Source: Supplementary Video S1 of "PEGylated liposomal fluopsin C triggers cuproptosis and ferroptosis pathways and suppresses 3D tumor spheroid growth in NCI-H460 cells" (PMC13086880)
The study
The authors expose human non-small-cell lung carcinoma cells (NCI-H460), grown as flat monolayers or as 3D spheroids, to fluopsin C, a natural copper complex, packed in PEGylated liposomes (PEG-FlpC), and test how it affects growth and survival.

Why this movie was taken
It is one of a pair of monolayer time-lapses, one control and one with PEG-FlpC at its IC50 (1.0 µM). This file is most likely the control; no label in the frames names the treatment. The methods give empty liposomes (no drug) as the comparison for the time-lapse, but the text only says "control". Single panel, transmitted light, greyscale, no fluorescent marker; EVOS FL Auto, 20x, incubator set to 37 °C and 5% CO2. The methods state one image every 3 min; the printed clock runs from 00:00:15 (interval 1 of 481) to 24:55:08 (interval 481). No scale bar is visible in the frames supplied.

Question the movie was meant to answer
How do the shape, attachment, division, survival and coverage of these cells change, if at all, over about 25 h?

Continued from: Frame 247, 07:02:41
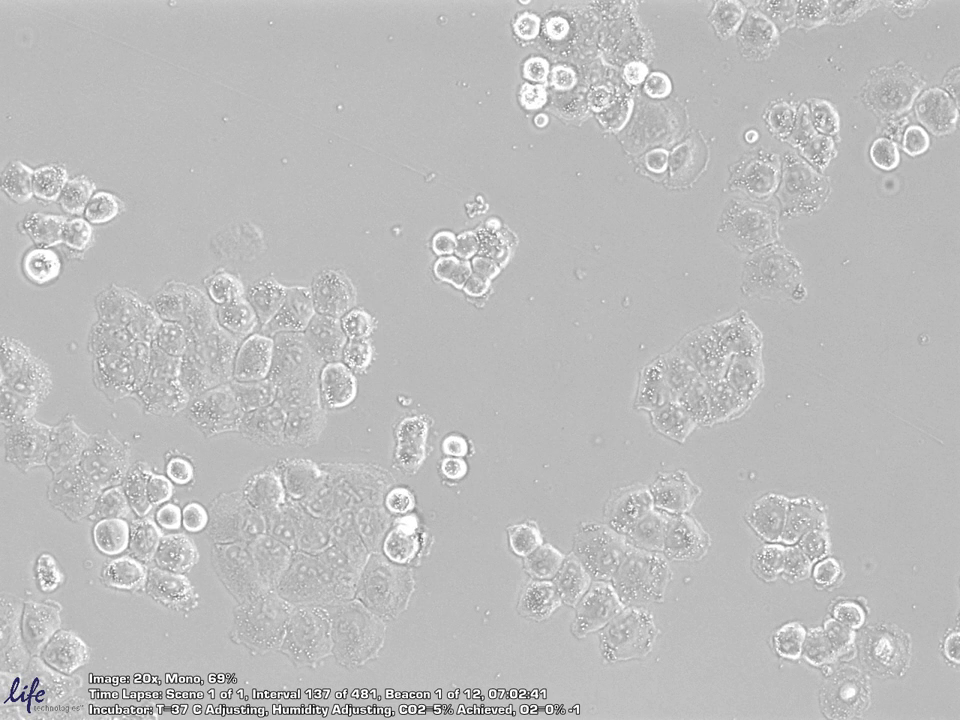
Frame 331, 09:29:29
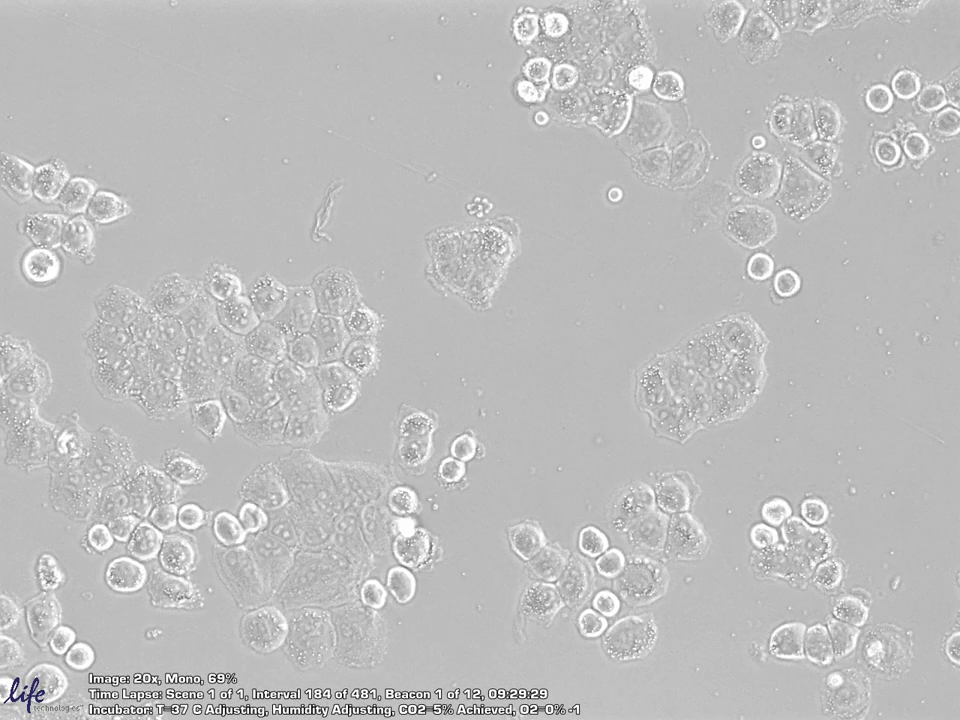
Mitosis now runs through nearly every island, inside as well as at the edges. In the left-hand island, an interior cell rounds up by 07:27 and is two by 07:52; its neighbour then rounds and divides by 08:42, as does a lower-edge cell. That edge cell shows paired bands at 08:17, probably separating chromosomes. The interior daughters flatten by 09:29, so the sheet probably recovers its packing through retained junctions and rebuilt adhesions. In the large lower island, flat cells on the left and right edges also divide, and another rounds below them.

The six small round daughters of the central cluster, born between about 05:00 and 07:02, flatten into one compact island with a thin margin, most of it by 08:17. Re-adhesion here therefore takes roughly one to three hours after division.

The isolated pair again shows a clear boundary, which weakens the failed-abscission idea. The chain's round cell and several at the uppermost island stay rounded, so a poorly spread minority persists.

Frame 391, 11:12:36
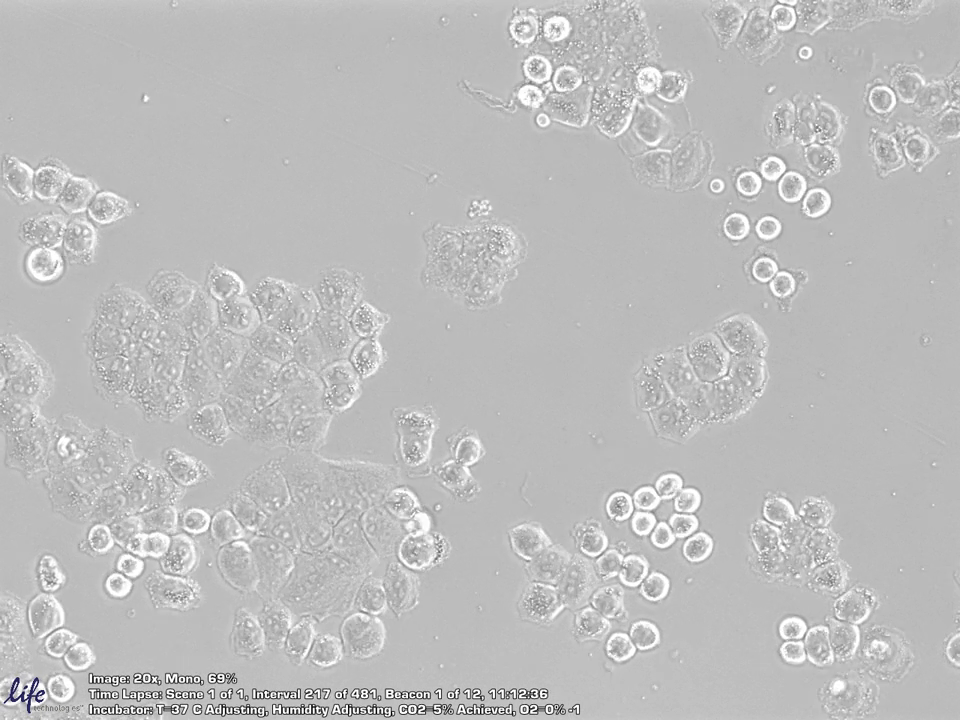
A burst of near-synchronous mitosis now runs through two neighbourhoods. Directly below the compact right-hand island, four flat cells loosen from the dish and round up, forming four bright, mostly separated cells by 10:22. They then divide within about 50 minutes of one another, leaving eight small round daughters by 11:12. Two large cells just below them split by 10:22. Above the right-hand island, three spread cells likewise become six, the last splitting by 10:56. Neighbours are probably recent descendants of one cell, and sister cells often keep correlated cycle times, though shared local conditions could contribute.

Most of these daughters are still round, so re-adhesion lags well behind cleavage. On the large lower island's bottom edge, one cell divides by 09:48 and others follow. Two upper cells of the right-hand island thicken, perhaps entering mitosis.

The upper isolated pair again lacks a clear boundary, so its outline cannot settle whether abscission failed. The chain's persistently round cell remains undivided.

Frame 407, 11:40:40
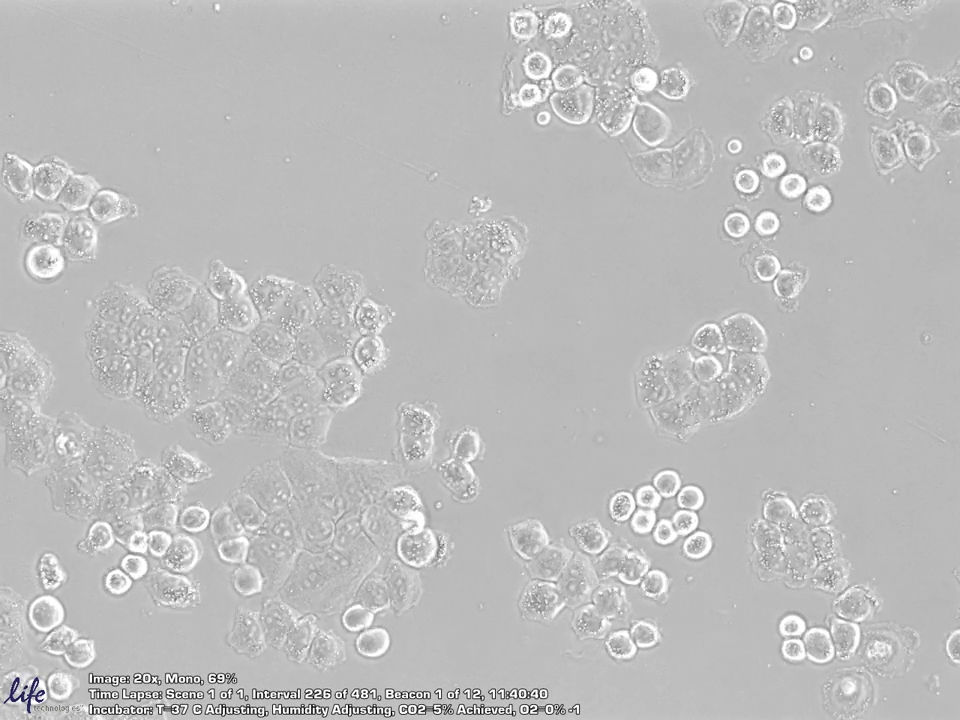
Three more cells complete cleavage, all furrowing at around 11:31. In the right-hand island, one of the two upper cells I flagged rounds up among its neighbours by 11:25, is a smooth oval at 11:28, pinches at 11:31 and is two thick daughters by 11:37, so its thickening was mitotic. It divides while enclosed by the sheet, so retained junctions probably keep both daughters in the island. The other flagged cell is now smoother but undivided. On the large lower island, a left-edge cell and a bottom-edge cell divide over the same minutes.

A bottom-left cell becomes a bright sphere and one under the uppermost island turns smooth and convex, probably entering mitosis.

Below the right-hand island, the eight recent daughters stay round, whereas some just beneath them, born by 10:22, are less refractile and more closely pressed together. This fits re-adhesion taking over an hour, against minutes for furrowing. The chain's round cell remains undivided.

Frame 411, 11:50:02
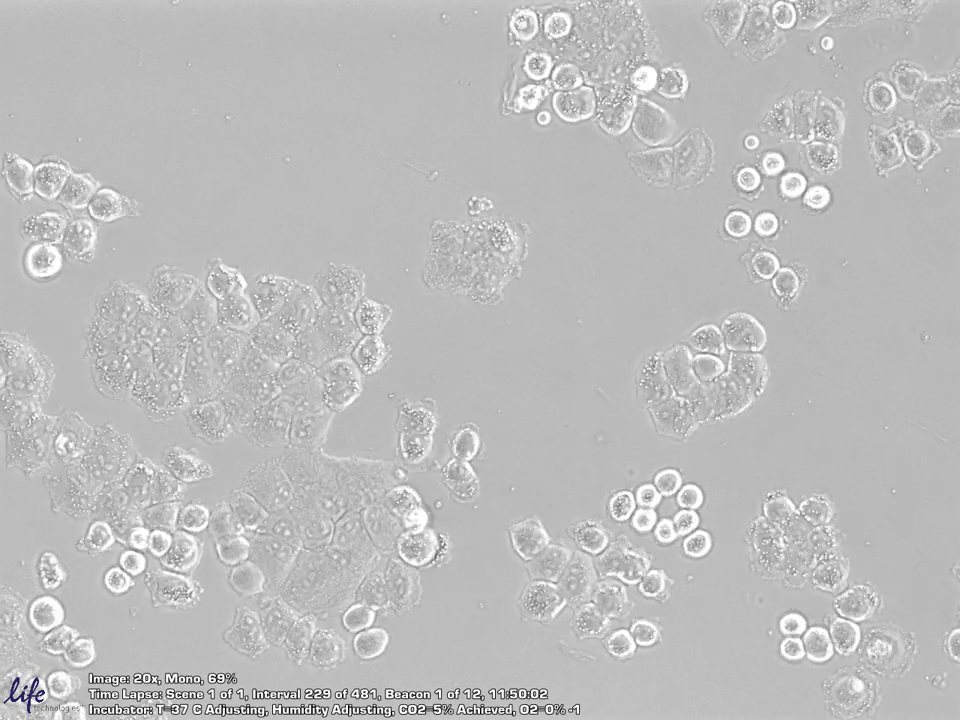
The culture is mostly between steps over these nine minutes: I see no new clear cleavage, and recent daughters begin to re-adhere. In the right-hand island, the lower of the two new daughters loses its bright, round outline and turns wedge-shaped between its neighbours within about 13 minutes of division. It is probably losing mitotic cortical tension and rebuilding adhesions. The cell on its left gains a sharp, convex border, so it may be thickening for mitosis, though being squeezed by the settling daughter would look similar. On the large lower island's left edge, the recently divided cells also become less refractile, consistent with flattening.

At the uppermost island, the smooth, convex cell is slightly less refractile and undivided, so its mitotic reading remains open. The bottom-left sphere has no furrow yet.

The upper isolated pair shows a clear boundary again, further weakening failed abscission. The eight daughters below the right-hand island stay round, so re-adhesion times differ between neighbourhoods.

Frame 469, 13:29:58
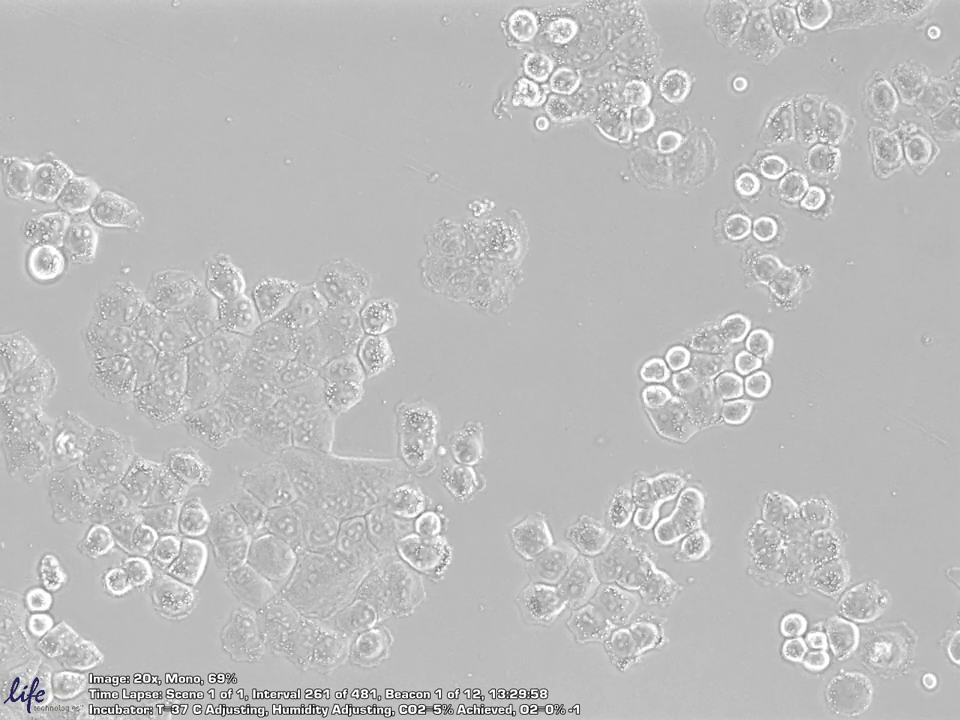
The right-hand island goes through a run of mitoses, which supports related or similarly timed cell cycles within one neighbourhood. Its thick upper-right cell divides by 12:21. The cell beside the settling daughter rounds up and divides by 12:40, so its convex border was mitotic rather than just squeezing. The lower-right cell splits by 13:11 and two edge cells by 13:29. All daughters stay in contact with the island, probably through retained junctions.

The smooth cell under the uppermost island also divides by 12:40, settling its mitotic reading; one daughter comes to lie on the edge of the flat pair. The bottom-left sphere splits by 12:05.

The eight daughters below the right-hand island draw together from about 12:40, some elongating and sharing outlines, before they flatten much. Cell-cell adhesion may therefore be recovering ahead of spreading, though true fusion cannot be excluded. The chain's round cell remains undivided.

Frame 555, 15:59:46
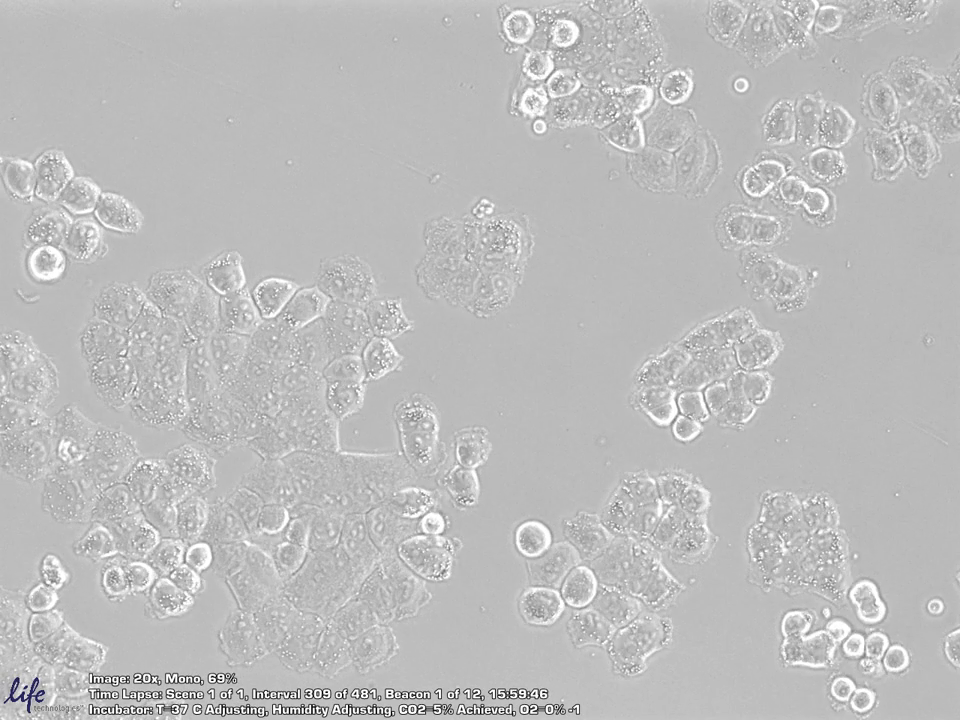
Re-adhesion now catches up with division. The eight daughters below the right-hand island flatten into one compact island, mostly by 14:45, with individual borders visible again. This argues against wholesale fusion and supports cell-cell contact recovering before full spreading. The right-hand island's daughters flatten too, as does the lower of the rounded sets above it. Under the uppermost island, the new daughter spreads beside the flat pair, making three thin cells.

Mitosis meanwhile moves to other neighbours. Beside the compact lower-right group, one cell divides by 14:17 and two more by 15:07; a fourth becomes a sphere by 15:35 and is furrowed now. The right-hand island's flat lower-left cell rounds up by 14:45 and appears divided by 15:35. Left of the eight daughters, three cells are now smooth and rounded, probably another related set entering mitosis.

Several round cells at the uppermost island still neither spread nor divide, so the poorly spread minority persists.

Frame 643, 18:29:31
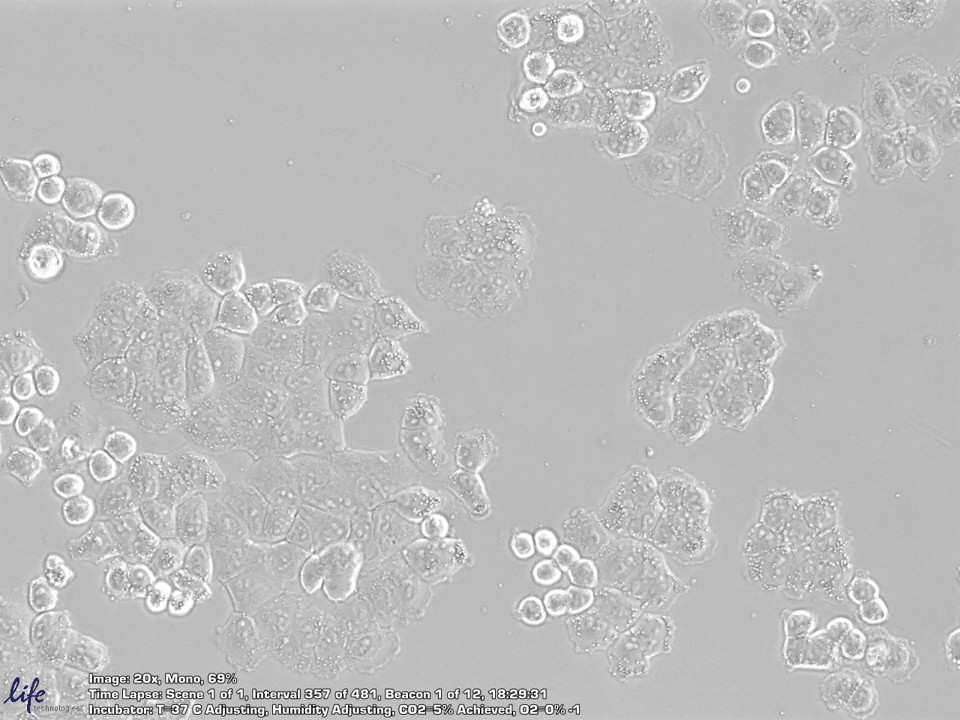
Mitosis now passes through neighbourhoods that had been quiet, again in local bursts. Left of the newly compact island that formed from the eight daughters, the three rounded cells divide, confirming their mitotic reading. A large round cell appears among them by 16:49 and splits by about 17:39, making eight round daughters. A second four-to-eight burst supports related cell cycles, though shared conditions remain possible.

On the large sheet's upper rim, two cells become four by 16:49 and wedge back into the rim by 18:29, probably rebuilding junctions and adhesions. Several cells at the far-left edge divide too; two flat neighbours then round up and split, the second within about 50 minutes. Inside the sheet's lower part, a flat cell rounds in place: a chromosome-like band crosses it at about 18:00, separates by 18:10, and a furrow cuts the cell in two by about 18:20. The two daughters stay pressed against a neighbour that is itself thickening, so the three together make the notched, several-lobed outline; this is an ordinary two-way division.

The right-hand island's thick rim cells flatten, as do several lower-right daughters. Several cells at the uppermost island remain round, so the poorly spread minority persists.

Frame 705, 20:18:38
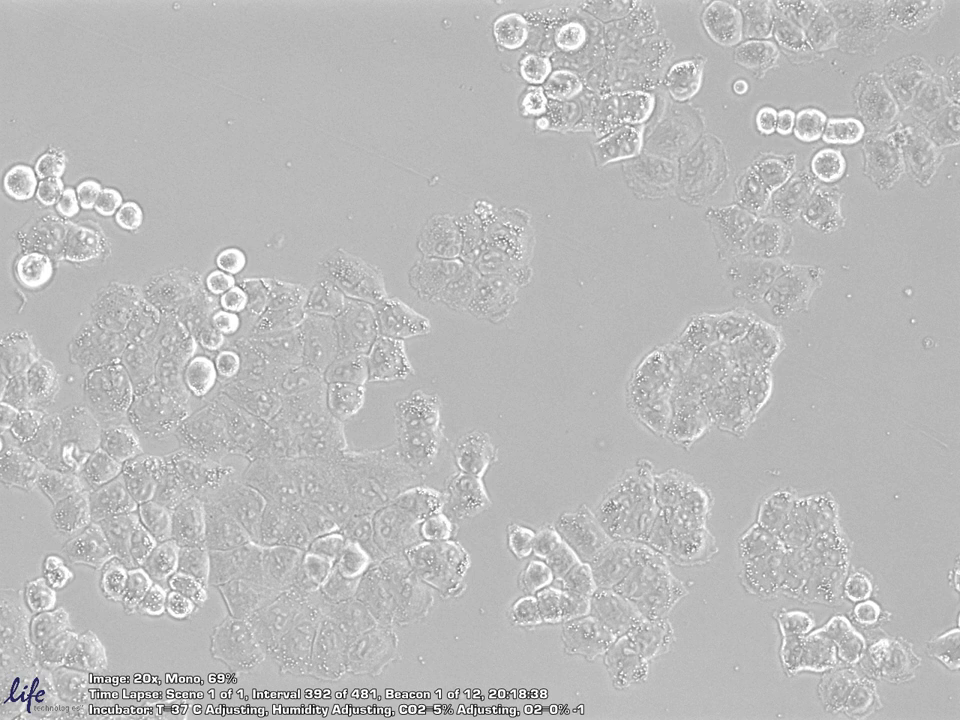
Mitosis spreads between neighbours at the large sheet's upper rim, which strengthens the case for locally correlated cell cycles. Two adjoining cells are spheres by 19:10 and four small daughters by 19:22; the rim cell above them then rounds up and splits by 20:00, making six. A flat, narrow cell beside them becomes a bright oval within about 20 minutes, probably entering mitosis. In the sheet's lower part, the thickened cell pressed against the two recent daughters rounds up, shows a chromosome-like band at about 19:09 and splits by 19:19, about an hour after its neighbour. The earlier pair flattens beneath the new one.

In the round chain, one large cell divides by 18:48 and another by 20:18. Neither is the persistently round cell at the chain's end, which is still an undivided sphere after 20 hours. In a four-cell group at the upper right, one cell divides by 19:44, another is now elongated and pinched, and two are spheres.

The eight daughters draw together and begin to flatten, repeating the earlier order of cell-cell contact before full spreading. Far-left daughters also flatten, narrowing the gaps in the sheet.

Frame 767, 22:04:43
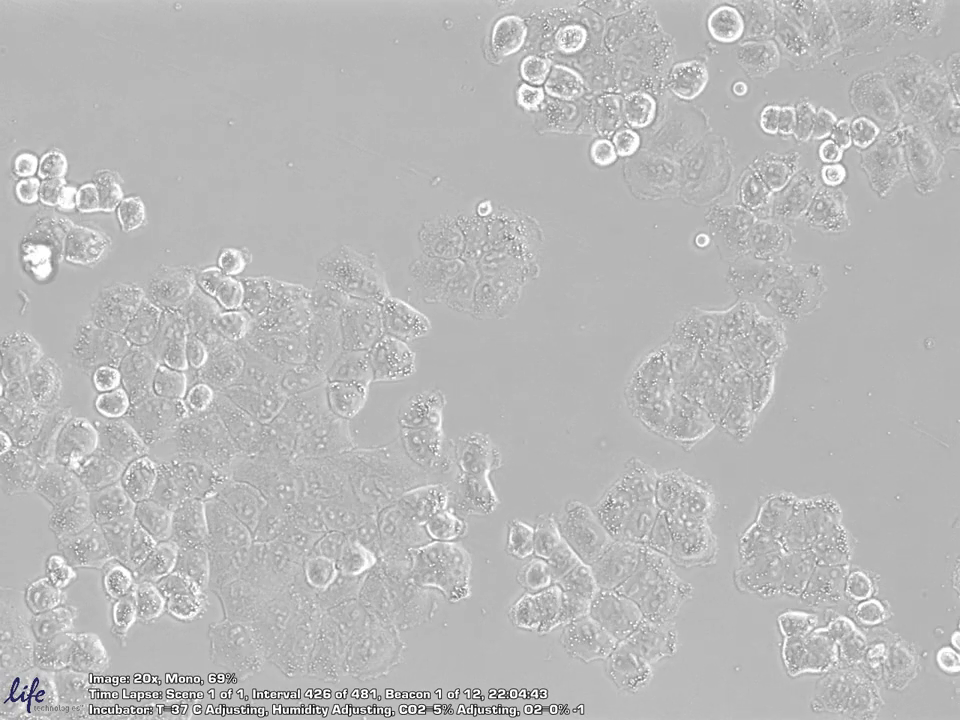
The culture keeps dividing, but one cell now probably dies. The chain's persistently round cell, beside the flat pair at the far upper left, has stayed an undivided, nearly constant-sized sphere for more than 21 hours; it erupts into lobes at about 21:40 and is a shrunken, very refractile mass by 22:04. This looks like blebbing followed by collapse, most likely apoptosis. A cell long stalled in its cycle, or one that never re-attached, could end this way, and its chromosomes cannot be followed.

In the four-cell group at the upper right, the remaining divisions finish by 20:34. This is a third four-to-eight burst, again fitting related cell cycles. The bright oval at the large sheet's upper rim also divides by 20:34, confirming its mitotic reading, and most daughters there wedge into the sheet by 22:04. An interior neighbour rounds by 21:49 and becomes two cells within 16 minutes.

In the upper-left chain, the large end cell divides by 20:52, while a neighbour spreads a thin margin. At the uppermost island, one lower-edge cell divides and a long-rounded cell gains a margin, so some of the poorly spread minority can still re-adhere.

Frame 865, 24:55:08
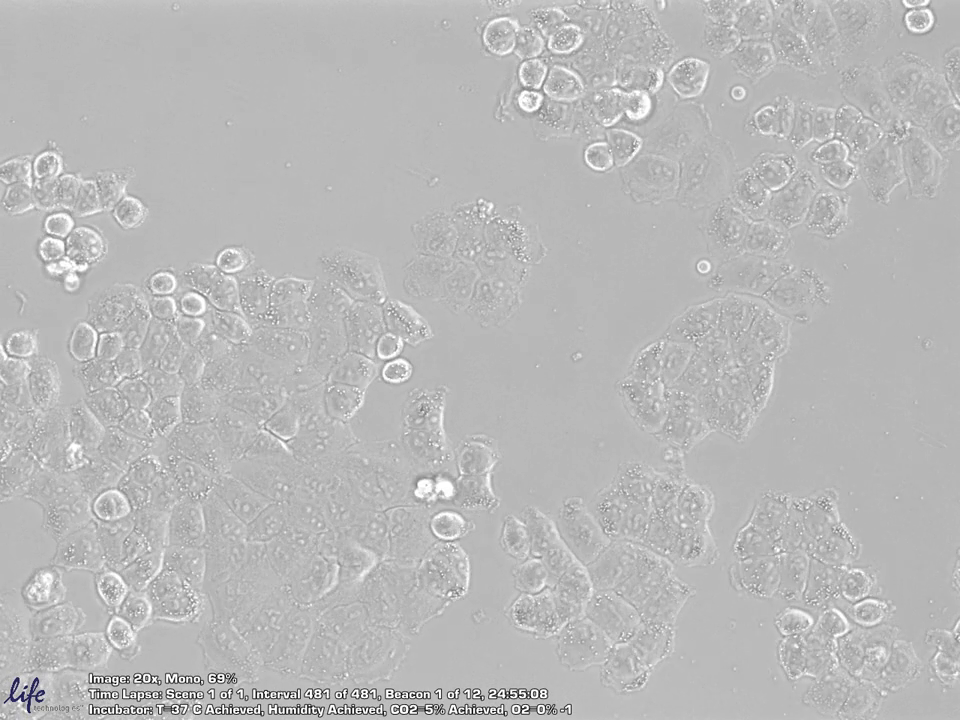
The culture ends still dividing, with a second clear death-like collapse. Along the large sheet's upper-left rim, one cell rounds by 23:31 and is two by 23:59; two neighbours, spheres at 23:59, have divided by 24:27, another local cluster. A right-edge cell rounds at about 24:00 and splits by 24:30. An interior cell divides by 23:31 and its daughters are largely flat within about an hour, so junctions on all sides may speed re-embedding. Rim daughters stay round longer.

At the sheet's right edge, a spread, granular cell lets go of the dish within about ten minutes, is a sphere by 23:01, blebs by 23:08 and remains a cluster of beads. This is probably apoptosis of an interphase cell, because rounding leads straight to blebbing. Followed back, it is probably a daughter of the slow rim mitosis.

The earlier dying cell re-expands into lobes, then fragments; the flat cell touching it still divides by 24:27, so that death does not block its cycle. This cell was born in the chain division at about 01:45, giving a cycle of about 22.5 hours. NCI-H460 is among the faster-growing lung lines [PMC5574231].

Both round chains flatten substantially, though some cells at the uppermost island stay round. Over 25 hours, division and re-adhesion outpace visible death, and cells go from covering about a third of the field to over half. This fits the drug-free reference, but cannot by itself identify the treatment.

